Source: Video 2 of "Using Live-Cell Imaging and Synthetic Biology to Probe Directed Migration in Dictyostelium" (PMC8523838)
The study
A review with practical advice on imaging single living cells of the social amoeba Dictyostelium discoideum, changing the activity of chosen molecules with added chemicals or light, and measuring the effects on signalling and movement.

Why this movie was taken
It is the example for one optogenetic tool, the Cry2PHR-CIBN pair. Cry2PHR is a light-sensitive domain from a plant cryptochrome; CIBN is its binding partner. Living AX3 cells express Cry2PHR, the only signal shown (greyscale, scanning confocal; the fluorescent tag is not named), and cAR1-CIBN, a plasma membrane anchor that is unlabelled and so not visible. A yellow square, when present, marks the region lit with 488 nm light. Single panel. The printed clock runs from -10:00 to 14:45 over 100 frames, with 00:00 the blue light stimulation; it is read here as min:s (about 15 s per frame), though the unit is not stated. Scale bar 5 µm.

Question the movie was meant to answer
Does the distribution of Cry2PHR in the cell change after blue light, and if so where, how soon and for how long?

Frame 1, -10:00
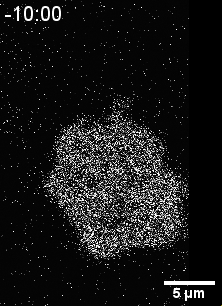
This Dictyostelium cell, an amoeba that crawls by pushing out actin-driven protrusions, carries a two-part light switch. Cry2PHR, the part we see, is a soluble protein free to diffuse through the cytosol. Its partner CIBN is fused to cAR1, the cAMP chemoattractant receptor that spans the plasma membrane, so it should line the cell surface unseen. From other work, blue light excites the flavin in Cry2PHR and changes its shape within seconds so that it binds CIBN; in the dark it reverts over minutes and lets go. The experiment asks whether 488 nm light pulls Cry2PHR out of the cytosol onto the membrane, and how long it stays. Here cAR1 serves only as an anchor and no signalling protein is named as cargo, so this tests recruitment itself rather than a signalling response.

Ten minutes before stimulation, the switch appears to be off: Cry2PHR fills the cell body and its lobes out to the edge, with no brighter rim, as expected for unbound protein. The grainy signal could hide weak membrane binding. Slightly dimmer patches inside are probably organelles such as vacuoles that exclude it. The irregular outline and a narrow, fainter projection, probably a thin pseudopod or filopod-like extension, suggest an active cortex, though motion cannot be judged yet.

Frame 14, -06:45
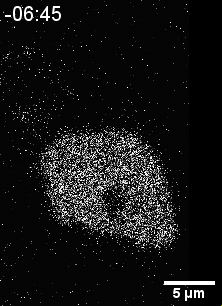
The cell keeps reshaping itself while the light switch stays off. Cry2PHR still fills the cytosol evenly, including new protrusions, with no bright rim, so neither the imaging light nor cell movement has visibly driven it onto the membrane. This is the baseline for judging the blue light response.

The narrow projection broadened at its base within 30 s and merged into the body by about -08:30, so it was more likely a pseudopod than a filopod. The lower lobe was also drawn in. A new lobe then pushed out at the lower right by -07:15 and had shortened by -06:45. Short-lived protrusions with little net travel suggest local bursts of actin assembly and retraction without a lasting front, as in unstimulated cells.

Round regions that exclude Cry2PHR come and go in overlapping succession. One near the lower edge (-09:45 to -09:00) and one in the upper body (about -09:00 to -08:00) each darken over about a minute and vanish within 15 s of being clear, and a third near the lower edge has darkened by -07:00. Slow filling and sudden loss fit contractile vacuoles, which in other Dictyostelium cells can fill and expel in about 70 s (PMC7262877). Movement out of the confocal plane or macropinosomes remain possible. Faint signal at the upper left may be another cell, barely in focus.

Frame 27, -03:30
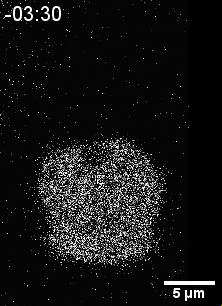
The cell is still in its unstimulated state, but one pseudopod has now lasted long enough to move the cell. By -05:00 a narrow pseudopod had pushed out from the lower edge, probably driven by branched actin assembly. It reached roughly 4 µm by -04:30 while the cell also spread sideways. In the next 30 s or so (two clock labels in this stretch are out of sequence), the side lobe on the right drew in and the pseudopod widened as cytoplasm filled it. By -03:30 the cell's centre had shifted about 2 µm that way, so this protrusion, unlike the earlier ones, was absorbed into the cell rather than simply withdrawn. Myosin II contraction probably helps pull in the other edges, though neither actin nor myosin is labelled.

Cry2PHR flowed into the pseudopod without forming a rim, so it still behaves as unbound cytosolic protein. Regions excluding it again came and went, near the pseudopod's base and by the upper edge, consistent with vacuoles but not proof of emptying.

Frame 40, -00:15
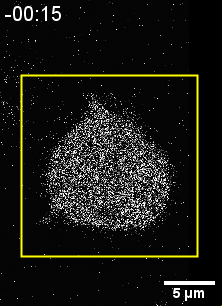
The cell has abandoned its earlier direction, still with its light switch off. The lower edge split into two corners by -03:00, then lobes at the lower left and right dominated in turn. Between -02:00 and -01:15 the cell drew in the lower-left lobe, pulling that edge back about 3 µm, probably by cortical contraction. The opposite edge then advanced about 3 µm in the last minute, ending in a tapered pseudopod at -00:15. The previous note's shift was therefore temporary, fitting competing protrusions without stable polarity. At the upper edge a region excluding Cry2PHR opened as a notch at -03:00 and was gone by -02:45; another lay there from about -02:00 to -01:30. These may be emptying vacuoles or macropinocytic pockets.

The 488 nm region is marked around the cell from -00:30, but Cry2PHR remains spread through the cytosol at -00:30 and -00:15, including the pseudopod's base, without a clear rim or any loss from the interior. With stimulation marked at 00:00, this is best read as the last pre-response state rather than failed recruitment, though the movie does not show when within this half minute the light was on. The region encloses the whole cell, so activated Cry2PHR should bind around its entire surface; this does not test local recruitment. Because the pseudopod precedes 00:00, its start cannot simply be credited to stimulation.

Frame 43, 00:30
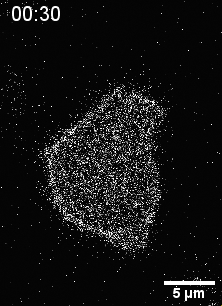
The light switch has turned on: Cry2PHR is leaving the cytosol and gathering at the plasma membrane, where cAR1-CIBN should be holding it. At 00:00 the interior signal has already dropped by about a third, and the band just inside the cell edge has risen from about 0.9 to 1.4 times the interior, most clearly along the lower and left sides. By 00:30 the rim lines much of the outline, including away from protrusions, at about the same average contrast. The signal summed over the whole section falls only about 10 to 15%, so most of the interior loss is redistribution; bleaching, or binding to membrane above and below the plane, could account for the rest.

Recruitment is thus close to complete within one 15 s frame of the marked stimulation, and at most about 30 s after the lit region was first drawn. Other work found recruitment to a CIBN membrane anchor in under 10 s (PMC5309899), as expected for a protein that can diffuse across a small cell in seconds. Much Cry2PHR remains cytosolic, perhaps because activation is incomplete or binding sites are limited. The rim's unevenness may reflect noise or sloping membrane.

Meanwhile the upper pseudopod broadens into a lobe, the lower-right corner pushes out and the cell lengthens by about 3 µm. Similar reshaping preceded the light, so it need not be a response to recruitment.

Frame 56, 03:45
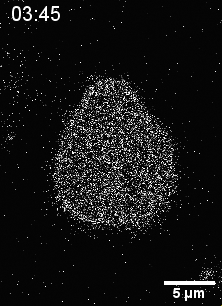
The light switch holds its engagement for about two minutes and then starts to let go. Cry2PHR's rim around the plasma membrane stays near its full contrast, about 1.4 times the interior, until about 02:00 (the 01:00 label is misprinted 00:00), lining pseudopods and quiet edges alike, as expected when the whole cell is lit. There is no distinct peak. The rim weakens from about 02:30, and by 03:45 it is hard to see, yet averaged around the outline it still keeps about half of its gain.

The interior signal rises again over the same time, but only by about a quarter of what was lost at 00:00. Rising interior with a fading rim points to release, probably as the flavin reverts in the dark and Cry2PHR leaves CIBN; the incomplete return fits protein still bound, with bleaching a possible contribution. Halving by about 03:45 is roughly in line with the 5 min release seen with CRY2 and CIBN in other cells (PMC5309899).

The cell meanwhile extends its left pseudopod about 3 µm by 01:15 and draws it back by 02:00. A thin process at the lower right, also about 3 µm long at 01:15, is mostly gone 15 s later. The cell then rounds up and tapers at the upper edge. Protrusions continue both with and without a strong rim, showing no clear effect of recruitment.

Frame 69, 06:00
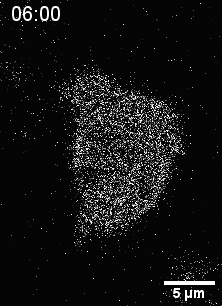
The light switch is still letting go, and the cell keeps crawling as more Cry2PHR returns to its cytosol. A hint of lower rim remains at 04:15, and after about 04:45 no continuous rim stands out from the noise. Averaged around the whole outline, however, the edge band is still slightly brighter relative to the interior than before the light, and this excess falls from about half of its plateau value at 03:45 to about a quarter by 06:45. Release is therefore gradual, fitting slow dark reversion of Cry2PHR, with a small fraction probably still bound. Changing cell thickness at the edge could also affect this small excess.

The cell draws in its tapered upper end by 04:15, pushes out a right-hand lobe by 04:45, then lengthens upward by 05:30. A lower-left pseudopod follows and narrows to a short tail-like corner, while a new lobe emerges at the upper left (the printed 05:00 and 06:00 here probably mean 06:00 and 07:00). Extension at opposite ends suggests competing actin-driven fronts rather than stable polarity. Regions excluding Cry2PHR near the left edge, clearest at 05:30, are probably vacuoles. Motility thus continues during release, with no obvious lasting effect of the light.

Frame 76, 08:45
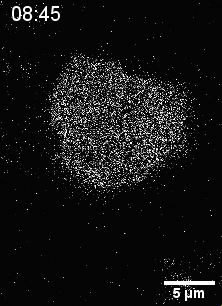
The cell now commits, at least for the moment, to one direction: it draws up its lower end and moves its bulk toward the upper-left lobe. The tail-like corner has been absorbed by 07:15, and the lower edge then retreats by about 4 µm in all, fastest between 08:15 and 08:30. That edge is acting as a rear, probably squeezed by myosin II contraction. At the opposite end the cell forks into two pseudopods (printed 07:00, probably 08:00). The right one is largely drawn back by 08:15, while the left persists and broadens as cytoplasm flows in. By 08:45 the cell is shorter, wider and nearly rounded, with a lobe spreading to the right, so polarity may be loosening again. Fork, choice and merging suggest fronts competing for limited resources.

Cry2PHR forms no visible rim and the switch shows no re-engagement. Averaged around the outline, the edge band keeps less than a quarter of its post-light excess and is still falling, so the last bound Cry2PHR is probably coming off. The brighter strip at the lower left at 07:30 is probably cytoplasm squeezed between a vacuole and the membrane, not recruitment.

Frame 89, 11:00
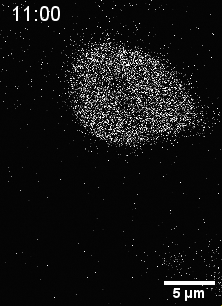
The cell loses its upper-left bias and turns toward the right, as the rounding at 08:45 hinted it might. Until 09:45 several protrusions compete: the right-hand lobe squares off and then tapers, while a blunt lobe pushes out about 1 µm from the lower edge. By 10:00 that lower lobe has been withdrawn by about 1 µm, and by 10:30 the cell is nearly round. Between 10:00 and 10:15 the whole outline jumps about 3 µm with almost no change of shape, about ten times its usual step; this is probably a shift of the field rather than crawling or rear contraction. A pseudopod about 2 µm long then grows from the upper right by 11:30 (the 10:00 and 11:00 that follow 10:30 are probably 11:00 and 12:00), as the left edge draws in. By the last frame its notch has gone and the cell tapers to the right, with a faint fringe that may be thin or out-of-focus lamella. The outline shrinks by about a quarter, so the cell may have become taller or shifted in focus.

Cry2PHR fills each new lobe without forming a rim, and from about 10:00 its edge-to-interior balance matches that before the light, so release now looks complete within the noise. The interior signal has risen to about 85% of its pre-light level. Release would raise it, as would a taller cell; bleaching may explain the shortfall.

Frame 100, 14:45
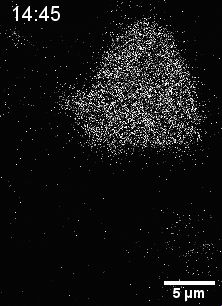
The cell ends the movie still exploring, with its light switch apparently off. Its turn to the right is brief: by 12:30 the right pseudopod has swollen into a broad lobe that reaches the edge of the imaged field, but by 13:00 (printed 12:00, and the starting 11:00 is probably 12:00) the left edge has drawn in about 2 µm and a blunt lobe has pushed about 2 µm from the lower edge. By 13:30 that lobe is largely withdrawn while the upper end tapers outward and a short remnant still points right. It is mostly drawn in by 13:45, a lower-right corner bulges again by 14:00 to 14:15, and a new pseudopod about 2 µm long emerges on the left by 14:45. Such switching fits competing actin-driven fronts, and also occurred before the light.

Cry2PHR fills each lobe without a rim, with the same edge-to-interior balance as before the light. Over the whole movie, then, recruitment is nearly complete within about one frame of the marked stimulation, holds until about 2 min, falls by half by about 3.5 to 4 min, and returns to baseline by roughly 9 to 10 min, although the rim is hard to see by eye after about 5 min. With only one stimulation, whether the switch can be re-engaged remains untested.

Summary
The cell carries a two-part light switch. Cry2PHR diffuses in the cytosol until blue light lets it bind CIBN, which is held at the plasma membrane by cAR1 and not seen. From -10:00 to -00:15 Cry2PHR filled the cytosol and every protrusion without a rim, so neither imaging nor movement visibly triggered the switch. The 488 nm region, covering the whole cell, was marked from -00:30 to 00:00. At 00:00 the interior signal had dropped by about a third and a rim had formed at nearly full contrast. It held until about 02:00, weakened from about 02:30, kept about half its gain at 03:45 and about a quarter at 06:45, and reached the pre-light level by roughly 09:00 to 10:00, though by eye it was lost after about 04:45. This fits dark reversion of Cry2PHR and its release from CIBN. Throughout, the cell extended and withdrew short-lived pseudopods, probably competing actin-driven fronts. These continued before, during and after recruitment, so this single cell shows no clear motility response.

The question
Yes: Cry2PHR moves from the cytosol to the plasma membrane after blue light. It does so within about one frame (15 s) of the marked stimulation, and at most about 30 s after the lit region is first drawn, around most of the cell edge, as expected for whole-cell illumination. It stays near its maximum for about 2 min, then leaves with a half-time of about 3 min. The evidence is the edge signal relative to the interior: about 0.9 before light, 1.4 from 00:00 to about 02:00, 1.2 around 03:30, 1.1 around 05:00 and 0.9 again from about 09:00. The interior regains about a quarter of its loss by 03:45 and reaches about 85% of its pre-light level by the end. The movie answers where and how soon clearly. How long is less exact, because the last part of the decay is close to the noise and depends on cell thickness, and several clock labels are out of sequence. One cell, with no control lacking CIBN, cannot prove that CIBN causes the recruitment.

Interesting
First, release is gradual, and the half-time of about 3 min is not far from the 5 min dissociation seen with CRY2 and CIBN in other cells (PMC5309899). In the paper's rapamycin movie, a different protein recruited to the same cAR1 anchor instead gains contrast over about 6 min and keeps its rim to beyond 17 min. That makes loss of the anchor an unlikely cause of the fade here; I am moderately confident that it is dark release. Repeated pulses at several light doses, with membrane-to-cytosol ratios from many cells, would test it.

Second, the cell's outline in this plane widens by about a quarter to a third soon after the light and has shrunk much of the way back by about 04:15, while its centre moves only about 0.5 µm per minute. An equally broad outline and similarly slow movement also occur near the start, so chance or a change of height may explain this; I have low confidence that recruitment or light matters. The final position is no evidence of directed travel, because about 3 µm of it comes from a single jump of the whole outline at 10:15. Tracking many cells with and without light, and with unanchored CIBN, would tell.

Third, regions excluding Cry2PHR darken over about a minute and then vanish within 15 s. They are probably contractile vacuoles, with moderate confidence; macropinosomes or movement out of the plane remain possible. A vacuole marker such as dajumin, a fluid-phase dye, or a change in osmolarity would separate these.

